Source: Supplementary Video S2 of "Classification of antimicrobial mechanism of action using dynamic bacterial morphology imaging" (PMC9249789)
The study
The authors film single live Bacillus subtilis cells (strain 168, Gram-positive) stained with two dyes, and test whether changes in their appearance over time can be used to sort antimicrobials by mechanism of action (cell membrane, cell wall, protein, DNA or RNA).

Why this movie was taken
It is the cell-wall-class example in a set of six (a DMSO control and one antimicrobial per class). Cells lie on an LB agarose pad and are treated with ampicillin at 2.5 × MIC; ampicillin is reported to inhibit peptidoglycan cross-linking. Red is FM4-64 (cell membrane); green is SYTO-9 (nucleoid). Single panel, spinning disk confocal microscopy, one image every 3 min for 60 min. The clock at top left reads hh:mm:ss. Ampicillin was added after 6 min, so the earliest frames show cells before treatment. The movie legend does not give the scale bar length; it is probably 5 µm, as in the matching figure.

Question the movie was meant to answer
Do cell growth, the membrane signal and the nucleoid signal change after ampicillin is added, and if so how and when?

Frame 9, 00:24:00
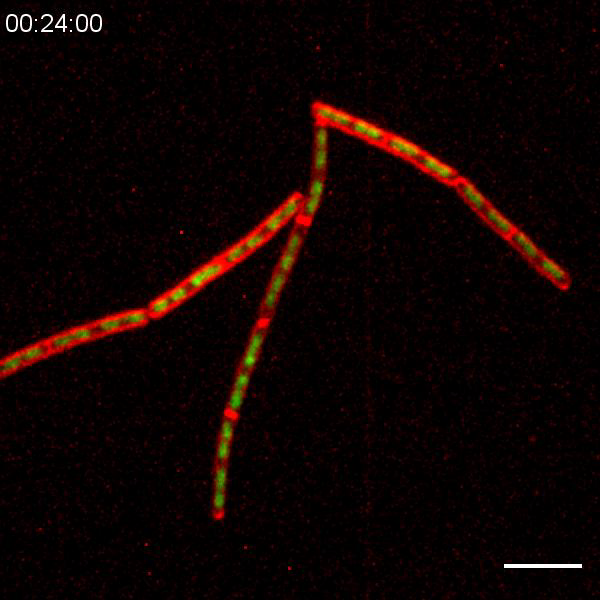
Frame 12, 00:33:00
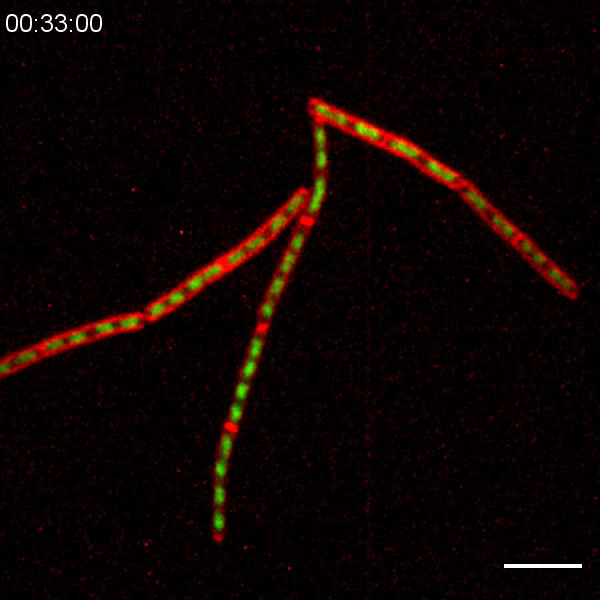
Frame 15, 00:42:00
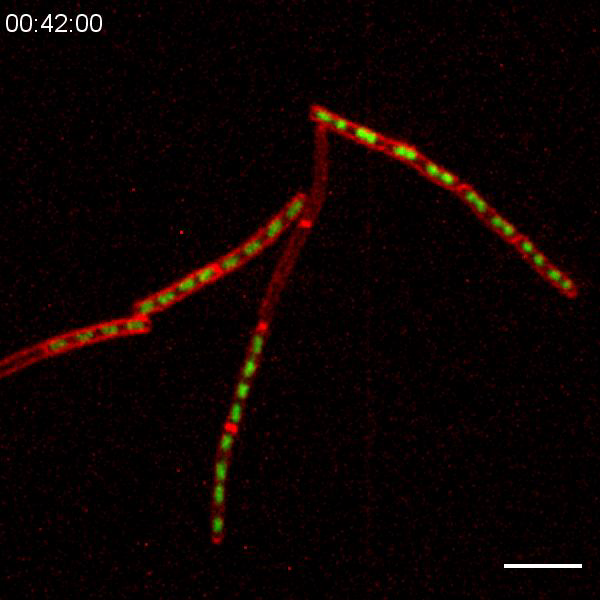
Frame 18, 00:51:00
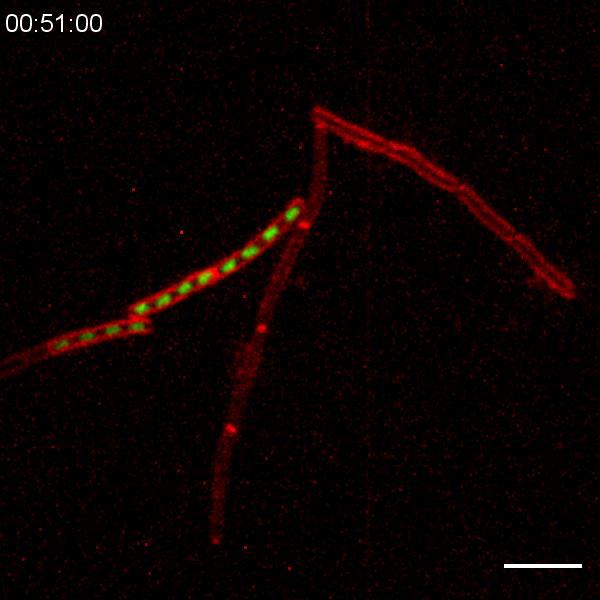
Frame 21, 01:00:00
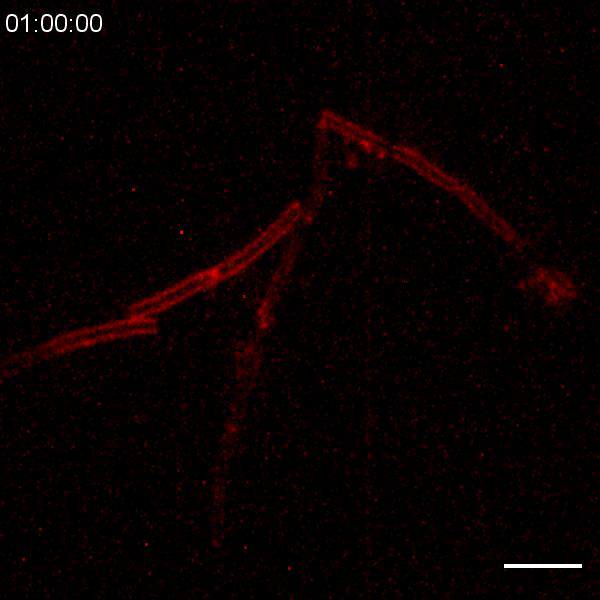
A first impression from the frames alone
Membrane material escapes at a cell tip while its nucleoids are still compact. Seen: at 45 min FM4-64 material lies beside the tip while bright discrete SYTO-9 bodies remain in that cell; the nucleoids are gone at 48, and the rod has not bulged generally. Known: in B. subtilis, prophage-encoded endolysin can open holes in the peptidoglycan through which membrane bulges and sheds vesicles before cells die. Inference: ampicillin may produce a similar local hole through unrepaired autolysis, or could even induce prophage lysis genes; the frames cannot tell these apart.

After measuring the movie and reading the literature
Membrane spills before DNA dye vanishes, once
In one of eight ampicillin-treated Bacillus cells measured, membrane-stained material stuck out of one side near the tip at the last time point at which its DNA dye was still at full brightness, three minutes before that dye signal vanished.

Ampicillin leaves the Bacillus wall unrepaired; the question is what fails first. In 1 of 8 cells measured, membrane-stained material is outside the rod at a time point when the DNA-dye signal is still full. In 2 of 8 it first appears in the same frame as dye loss, and 5 of 8 do not show the order. Any claim therefore concerns one cell.

For that cell the sighting is solid. At 45 min a patch lies on one flank, about 1.5-3.3 µm from the free tip. Its flank-to-core ratio jumps from 0.04 to 0.35, against a null maximum of 0.119 in this movie and 0.159 in CCCP. It stays in place for three frames. SYTO-9 is undiminished (8912; 7423-9314 in the three frames before), then 352 at 48 min, and the rod has not swollen. At 54 min the rod has parted beside the patch and the tip is debris. The opposite flank carries a weak signal beforehand (up to 0.18), so small ratios mean nothing.

What is untested comes next. No wall label shows a hole. Methods give z-stacks every 3 min without a channel order, so rupture between the green and red stacks could mimic the order; my test for that was indecisive. No second cell-wall-drug movie exists, and no mutants. The loss of SYTO-9 cannot be read as loss of DNA, because CCCP removes the signal while DAPI nucleoids stay.

The best reading is a local side-wall breach with membrane herniation before the cell loses its internal state. Drift from the neighbour is unlikely, given a 15 µm distance and the later break at the patch edge.

The source paper profiles this same cell in Fig. 3 and says disintegration follows stain loss. Fig. 7 even draws membrane tufts rising from cell-wall-class cells, but on cells without stain. So extrusion is known to the authors; its presence at a fully stained time point is not reported.

The wider literature is close. Endolysin holes let membrane protrude before death in strain 168 (PMC5589764). Penicillin G induces prophage in B. subtilis, and lysis is slower without prophages (PMC5847170), so the reader's prophage idea is not new and cannot be separated here from ordinary autolysis. Beta-lactam vesicles are described in other Gram-positives. This is a new case of a known kind, resting on one event.

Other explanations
1) Order produced within one time point: green and red stacks taken one after the other, so rupture fell between them. About 25%. For: Methods give z-stacks and no channel order; 2 of 8 cells have same-frame onset. Against: needs a coincidence of seconds in 180 s. My red-channel test was indecisive. The material would be real, the 'before' only seconds.
2) Debris drifted from neighbour R1, which lost SYTO-9 in frame 16. About 7%. Against: R1's own patch is about 230 px (15 µm) away, the R2 patch is stationary for three frames and the wall breaks at its edge.
3) Focus, brightness or codec artefact. Below 3%: one flank, six frames, 0.35 against null maximum 0.119; frame 14 was brighter without it.
4) Cause of the hole, given a hole: prophage endolysin about 30%, ordinary autolysin imbalance about 70% (inference). For prophage: PMC5589764; penicillin G induces prophage and a prophage-free strain pales and lyses more slowly (PMC5847170). Against: only 39 min after drug, and the source's autolysin explanation suffices.

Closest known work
Nearest, opened (passages): PMC5589764: B. subtilis 168, FM4-64, LB agarose; prophage endolysin makes 40-200 nm holes, membrane protrudes and is shed, early cells have normal cytoplasm, then integrity is lost and cells die. Same: local protrusion before death without whole-wall collapse. Differs: mitomycin or induced endolysin, SYTOX not SYTO-9, 30-min intervals. LEFT AS NEW: only that one ampicillin-treated cell shows this with full SYTO-9 at the preceding sample.
PMC5847170 (passages): penicillin G induces prophage in B. subtilis and lysis is slower without prophages; covers the reader's prophage idea. No membrane extrusion under the beta-lactam alone in the passages read.
PMC9600169 (passages): cites beta-lactam-induced vesicles in S. aureus and L. casei, and autolysin-dependent vesicles in B. subtilis and S. aureus.
PMC7713300 (listing only): ampicillin raises vesicle secretion in MRSA.
PMC10336097 (passages): lysis after wall inhibition linked to oxidative membrane damage.
PMC13270295 (passages): wall pores after teichoic acid depletion.

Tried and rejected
Straightening in a check used wrong coordinates for two chains; redone in a check. The ring test in a check did not separate positive from negative frames and is not used. A check's main-movie trace missed the patch; replaced by a check, where the same statistic finds the positive and stays low in CCCP and in DMSO away from a touching chain. The red-channel timing test was indecisive. C2 frame 16 (0.20) was considered as a second case and rejected as borderline and on the wrong side. Movies S4-S6 (non-wall drugs) were not opened.

